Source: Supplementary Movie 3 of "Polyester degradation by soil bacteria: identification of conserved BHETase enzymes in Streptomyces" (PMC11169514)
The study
The authors study Streptomyces, filamentous soil bacteria that grow from spores, and BHET, a small building block of the plastic PET. They test what the gene lipA, annotated as encoding a secreted lipase, does to BHET, using strains with the gene deleted or overexpressed.

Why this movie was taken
It shows the lipA knock-out of Streptomyces coelicolor M145 (ΔlipA) with BHET; companion movies show BHET without bacteria, the wild type and three overexpression strains. Spores were precultured for 48 h, then put in a well of rich liquid medium (TSBS) with 0.25 mM BHET at 30 °C. Single bright-field view, 40x, no fluorescent marker; the diamond-shaped particles are BHET. One picture every 15 min; the methods say 60 h in total, but the printed clock (h:min:s) runs from 0:00:00 to 68:45:00. Scale bar 10 µm.

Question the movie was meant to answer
Without lipA, how do the bacteria and the BHET particles look over time, and does either change?

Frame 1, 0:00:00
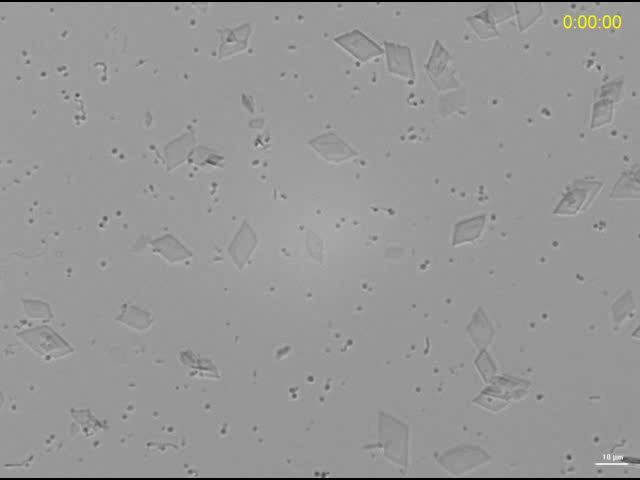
The system pairs a filamentous bacterium with a solid ester. In work on Streptomyces generally, a spore swells, pushes out a germ tube and grows by adding wall at the hyphal tip; branching then builds a mycelium, which secretes enzymes to digest what it cannot take up whole. BHET is terephthalate carrying an ethylene glycol ester at each end, so a secreted esterase could cut it to MHET, as a hydrolase from another Streptomyces does [PMC11485624], and then to terephthalate. If LipA does this, it would probably drain dissolved BHET and cause the particles to dissolve. Deleting lipA tests whether the cells can still do this with their other hydrolases, while the rich medium lets them grow without using BHET as food.

At time zero the culture is barely filamentous. Despite the 48 h preculture, most cells are small round bodies, single, paired or in short chains, that look like spores; only a few short threads could be germ tubes or hyphal fragments. BHET is present as sharp-edged rhombic plates, mostly 10–18 µm long with a few thin ones of about 5–7 µm, alone or stacked, suggesting crystals. Some spores lie beside plates, but most are scattered, so no preference for BHET is evident. The plates' straight edges give a baseline against which to judge later erosion or growth.

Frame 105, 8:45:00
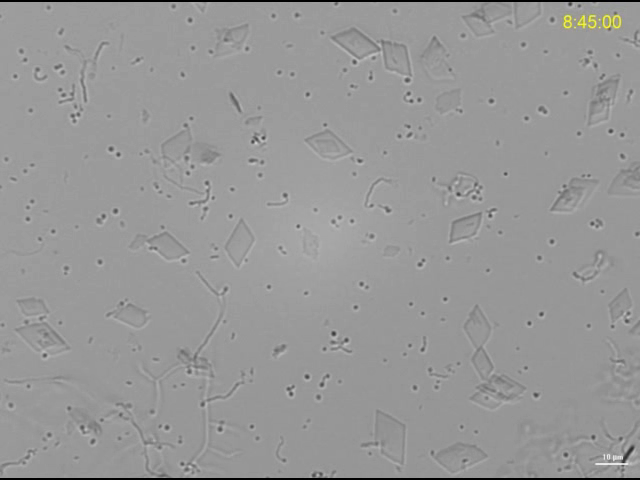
Without lipA the spores can still germinate and build branching hyphae, so the gene is not needed for early growth in this rich medium. Germination is very uneven. One spore had a germ tube by 1:30 that reached roughly 14 µm by 3:00, then barely lengthened; its tip may have stalled or grown out of focus. Another sent out its tube only around 6:15 and was still lengthening it at 8:45, and most round cells remain ungerminated, perhaps dormant or no longer viable. The longest hyphae lie in the lower left, where they have side branches, as expected when new growing tips are set up along older wall.

The BHET plates keep their size and outlines, including those touching spores; one small particle now looks like a dark needle, probably a plate tipped on edge. Some hyphae pass through a BHET cluster without visibly eroding it, so contact alone does not dissolve it yet. With so little mycelium, however, any remaining esterase activity could be too low to show, so it is too early to attribute this stability to losing lipA.

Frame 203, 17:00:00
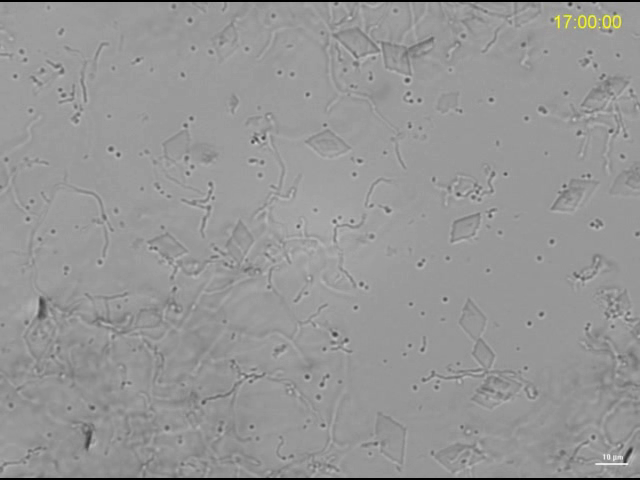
The knock-out has moved from scattered hyphae to an expanding mycelium, so losing lipA does not stop sustained growth in rich medium. The lower-left network thickens into a mesh, and new hyphae enter from above. One advances roughly 25 µm between 11:30 and 12:45, then gains little after 14:00 as its tip stalls or leaves focus. Spores beside plates and in open medium both germinate late, while many remain round, so germination shows no clear link to BHET.

Hyphae now seem to move BHET mechanically. A hypha reaches the pair of plates at the network's left edge by about 11:00; by 11:15 one plate stands edge-on, and the other then shifts and tilts. The earlier dark needle now shows a small diamond face, supporting the tipped-plate reading.

Most large plates keep their outlines, even under hyphae, but the thinnest plates begin to dissolve. A thin central plate is lost among hyphae from about 13:45, which alone could be covering or displacement. A small plate in open medium, touched by no visible hypha, becomes ragged and shrinks between about 14:00 and 17:00, so BHET is probably starting to leave the crystals into the medium. Thin plates would show such loss first because they hold least material.

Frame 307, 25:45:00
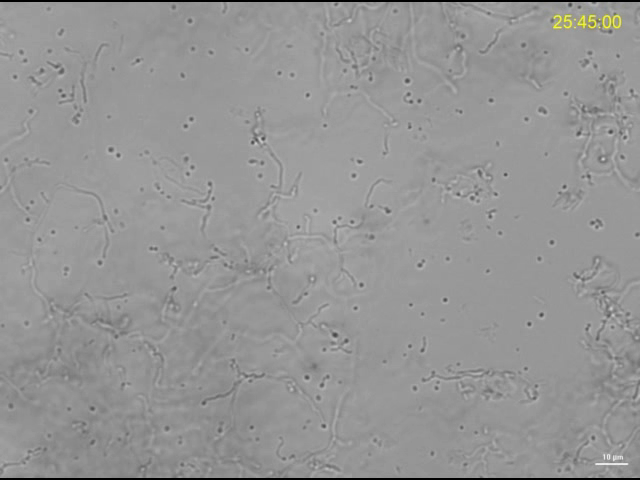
Without lipA the culture still loses its BHET crystals: nearly every plate standing at 17:00 is gone by 25:45, leaving only faint, ragged traces. Some small plates and some within the dense mycelium go first, by about 19:45. Larger ones pale while largely keeping their outlines, suggesting thinning across their faces, though some also lose their corners, then become ragged and break up between roughly 21:15 and 25:45. Hyphae and spores remain where plates lay, so the plates did not simply drift away or leave focus.

Plates in open medium, away from the main mycelium, dissolve too, losing half their contrast at about 22:45–23:00, around an hour and a half after a plate nearer the central hyphae. In the companion movie without bacteria, plates keep their outlines throughout the same period, so spontaneous dissolution is unlikely and the culture probably causes the loss. A solution-wide process fits best: other secreted esterases may cut dissolved BHET, pulling more off the crystals, as enough mycelium accumulates; a change in the medium such as pH is also possible. S. coelicolor carries more than 50 genes for putative lipolytic enzymes [PMC3292560], so such redundancy is plausible. LipA is therefore not essential for crystal loss, though it could speed it.

Growth is modest, mainly new hyphae at the right and top, with many spores still ungerminated.

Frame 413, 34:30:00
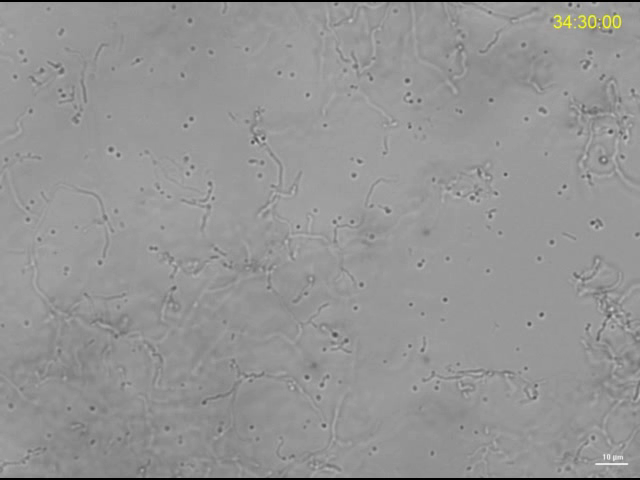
Without lipA, the last BHET is cleared early in this interval and the system then largely settles. The small faint traces in open medium are gone by about 28:30, and the ragged remnant just below a horizontal hypha at the lower right is gone by about 28:00, leaving short pieces of hypha. No plates re-form, so dissolved BHET probably stays below saturation. Plates persist in the companion movie without bacteria, which argues against simple dissolution and favours hydrolysis to more soluble products, although bright field cannot show those products.

The irregular ring of material right of centre hardly changes in almost nine hours, as expected for cells rather than crystal: it arose as a curled hypha from a cluster of round cells between about 3:00 and 6:00, where no plate lay.

Most in-focus hyphae barely lengthen, and most round cells stay ungerminated. Growth here has nearly stalled, perhaps from local nutrient or oxygen limits, though tips could be extending out of focus. The slowdown follows BHET loss, but nothing shows that one causes the other.

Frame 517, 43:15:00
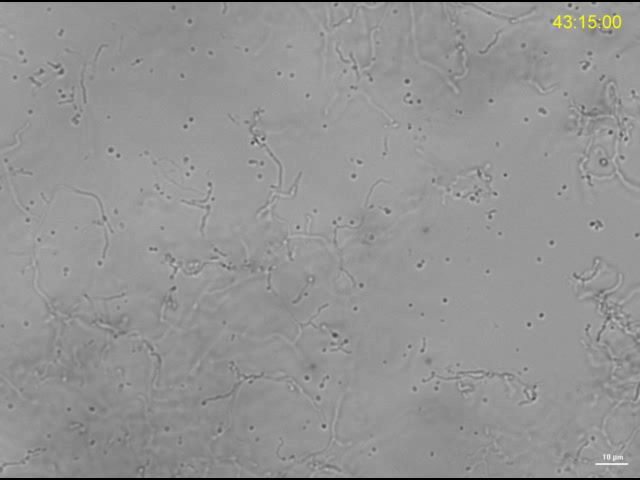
The knock-out culture is now almost static: over nearly nine hours the in-focus hyphae keep the same tips and branches, including those at the lower-left mycelium, and the round cells in open medium remain ungerminated. In Streptomyces generally, tip extension needs a steady supply of wall precursors, so these hyphae have probably stopped growing, perhaps through nutrient or oxygen shortage. They keep their outlines, so there is no sign of widespread lysis, but bright field cannot tell resting cells from dead ones. Only minor changes occur. A small chain near the left edge is displaced by about 36:00, probably by drift, and a short loose rod at the right is gone; similar rods drift through the companion movie without bacteria, so it need not be Streptomyces.

No BHET plates return, so the loss looks lasting. The ring right of centre is unchanged again, and the short pieces beside the lower-right horizontal hypha also persist, as expected for cell material.

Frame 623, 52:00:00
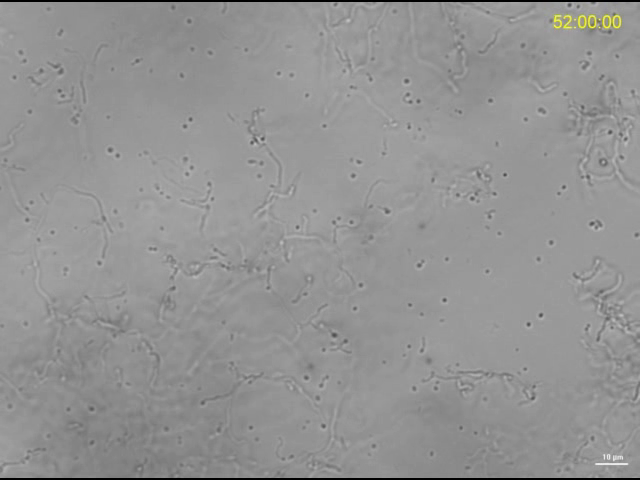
The ΔlipA culture stays in its stationary-looking state: over almost nine more hours no in-focus hypha clearly lengthens or branches, and the round cells in open medium neither germinate nor disperse. The branched hyphae near the centre shift by only a micrometre or two, more like passive settling of a flexible network than tip growth.

Several hyphae near the centre and upper left look paler. Loss of cytoplasm could do this, since ageing Streptomyces mycelium is known to lyse in places, but other threads in the lower-left mycelium become easier to see, so a small focus change is the likelier cause. Hyphal outlines remain continuous, giving no firm sign of lysis.

No BHET plates reappear, so dissolved BHET probably remains below saturation. The persistent fragments beside the lower-right horizontal hypha still look unchanged, which again fits cell material better than dissolving crystal. With growth and crystal loss both finished, this period cannot show whether the mutant's remaining enzymes are still active.

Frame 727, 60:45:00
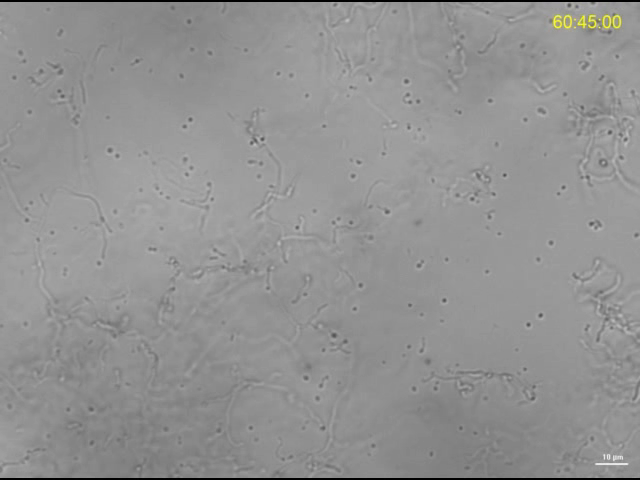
The ΔlipA culture remains in its stationary-looking state, with no clear tip extension, new branches or germination among the round cells in open medium over almost nine more hours. The mycelium does move slightly. The branched hypha at the lower centre keeps its outline until about 57:45, then by 59:15 turns from dark to pale along its middle, and its left arm is nearly lost from view by 60:45. Local lysis could empty a hypha this way, but the reversal of contrast fits better with the thread lifting or sinking out of the focal plane. Hyphae and spores at the right stay equally sharp, so this is probably local shifting of a loose network; the paling noted at 52:00 may be the same, rather than a field-wide focus change.

BHET plates still do not return. The fragments beside the lower-right horizontal hypha keep their shape, again as expected for cell material. Whether these cells are resting or dead remains unresolved without a viability marker.

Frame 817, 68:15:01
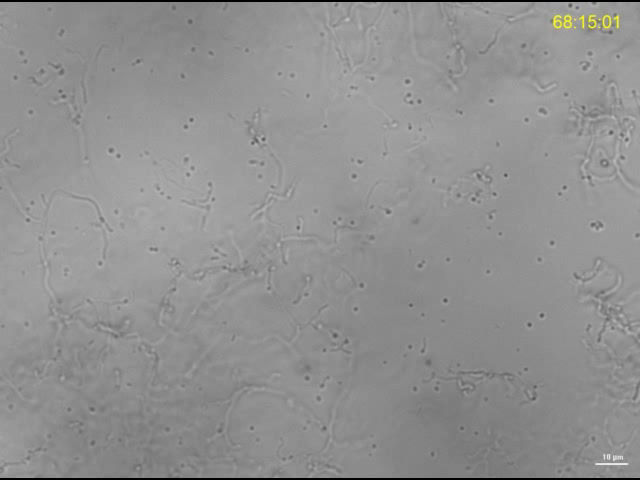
The ΔlipA culture ends this interval in the same stationary-looking state: round cells in open medium do not germinate, and the cell material along the lower-right horizontal hypha keeps its form. In the left-hand mycelium, by about 64:30 the pale limb joining a curved hypha to the thread descending toward the lower-left mesh stands out more strongly. Tip growth did not build this link, because the same continuous hypha was already present at 17:00; it has probably only moved slightly relative to the focal plane. The lower-central hypha's left arm also shows as a continuous thread again, which argues against the local lysis considered at 60:45.

BHET plates remain absent. Overall, the mutant germinates, branches and stops growing, while the large crystals persist through 17:00 and then vanish. LipA is thus not required for crystal loss. Plates persist to the end of the companion movie without bacteria, so the loss probably depends on the culture rather than on spontaneous dissolution. Whether lacking LipA slows hydrolysis needs matched wild-type fields and chemical measurement.

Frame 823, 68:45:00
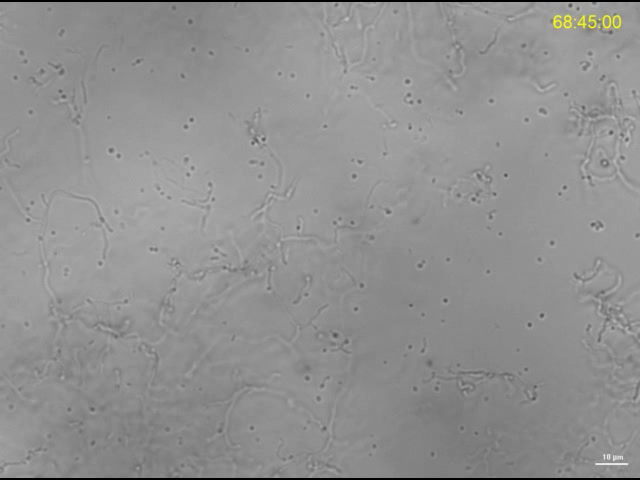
The ΔlipA culture does not visibly change in this last half hour. At the pace of the fast hypha seen between 11:30 and 12:45, a growing tip would have advanced about 10 µm, yet no in-focus tip moves detectably. Even this short interval therefore supports arrested extension rather than growth at the early rate, though very slow growth, or growth out of focus, would escape notice. The round cells in open medium stay ungerminated, and the cell material along the lower-right horizontal hypha keeps its form. A few threads near the centre differ slightly in contrast, no more than small shifts in focus would produce.

No BHET plates re-form. The mutant thus finishes as a sparse mycelium, resting or dead, in medium without visible crystals. Their absence shows only that solid BHET is gone; it does not tell us whether the dissolved compound was hydrolysed, or by which enzyme.

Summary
*Streptomyces* germinates from spores, extends hyphae at their tips, branches into mycelium and, as known from other work, secretes hydrolases. An esterase could cut dissolved BHET and so draw more off its crystals; this movie tests that system without LipA.

At 0:00 the culture was mostly round, spore-like cells among sharp-edged BHET plates. Germination was uneven: one spore had a germ tube by 1:30, others germinated hours later, and many never did. By 17:00 branched mycelium occupied the lower left and hyphae had displaced some plates. Most large plates kept their outlines, but a small thin plate in open medium had been shrinking since about 14:00. Some small plates and some within dense mycelium were gone by about 19:45. Larger plates paled, became ragged and mostly broke up between 21:15 and 25:45, including those in open medium; the last faint traces were gone by about 28:30. Growth nearly stalled by 34:30. Until 68:45 the hyphae only shifted slightly, without clear lysis, and no plates returned.

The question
Both change. Without LipA, the bacteria germinate unevenly, form branched mycelium and then nearly stop growing. Large BHET plates mostly persist through 17:00, then disappear almost completely by 25:45 and do not re-form. The movie answers the visual question clearly: 0:00 and 17:00 show plates, while 43:15, 60:45 and 68:45 show cells without them.

It only partly addresses LipA's role. LipA is not required for visible crystal loss. In the no-bacteria movie the plates persist to 68:45, so the loss probably depends on the culture rather than on spontaneous dissolution. In the companion movies, wild-type plates already look ragged by 15:45 and most are gone by 22:15, although some dark ones remain when that movie stops at 24:45; the overexpression strains lose nearly all by about 18:00–19:45. This order would fit LipA speeding the loss, but each strain has one field and the amount of mycelium differs. Replicate fields matched for mycelium, plus measurement of BHET, MHET and terephthalate, are needed to show a delay and to identify hydrolysis.

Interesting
First, plates far from the main mycelium vanished within hours of the others after a long delay. Secreted enzymes may have accumulated and spread, or the medium itself may have changed. *S. coelicolor* has more than 50 genes for putative lipolytic enzymes [PMC3292560], so other esterases could stand in for LipA. The delay is clear; its cause is uncertain. Adding filtered culture medium, active or heat-killed, to fresh crystals while measuring products and pH would test this.

Second, many round cells stayed ungerminated beside growing hyphae. They could be dormant, dead or inhibited by neighbours; germinating spores are reported to secrete germicidins that block germination nearby [PMC6262040]. I am confident of the unevenness, not its cause. Viability staining, replating in fresh medium and a BHET-free control would separate these.

Third, extension nearly stopped after crystal loss, without obvious lysis. Nutrient or oxygen shortage, or accumulated products, could arrest tips; the link to BHET may be coincidence. I am fairly sure that in-focus hyphae stalled, but growth out of focus remains possible. Z-stacks, a wall-synthesis label and medium replacement, with and without BHET or its products, would test this.

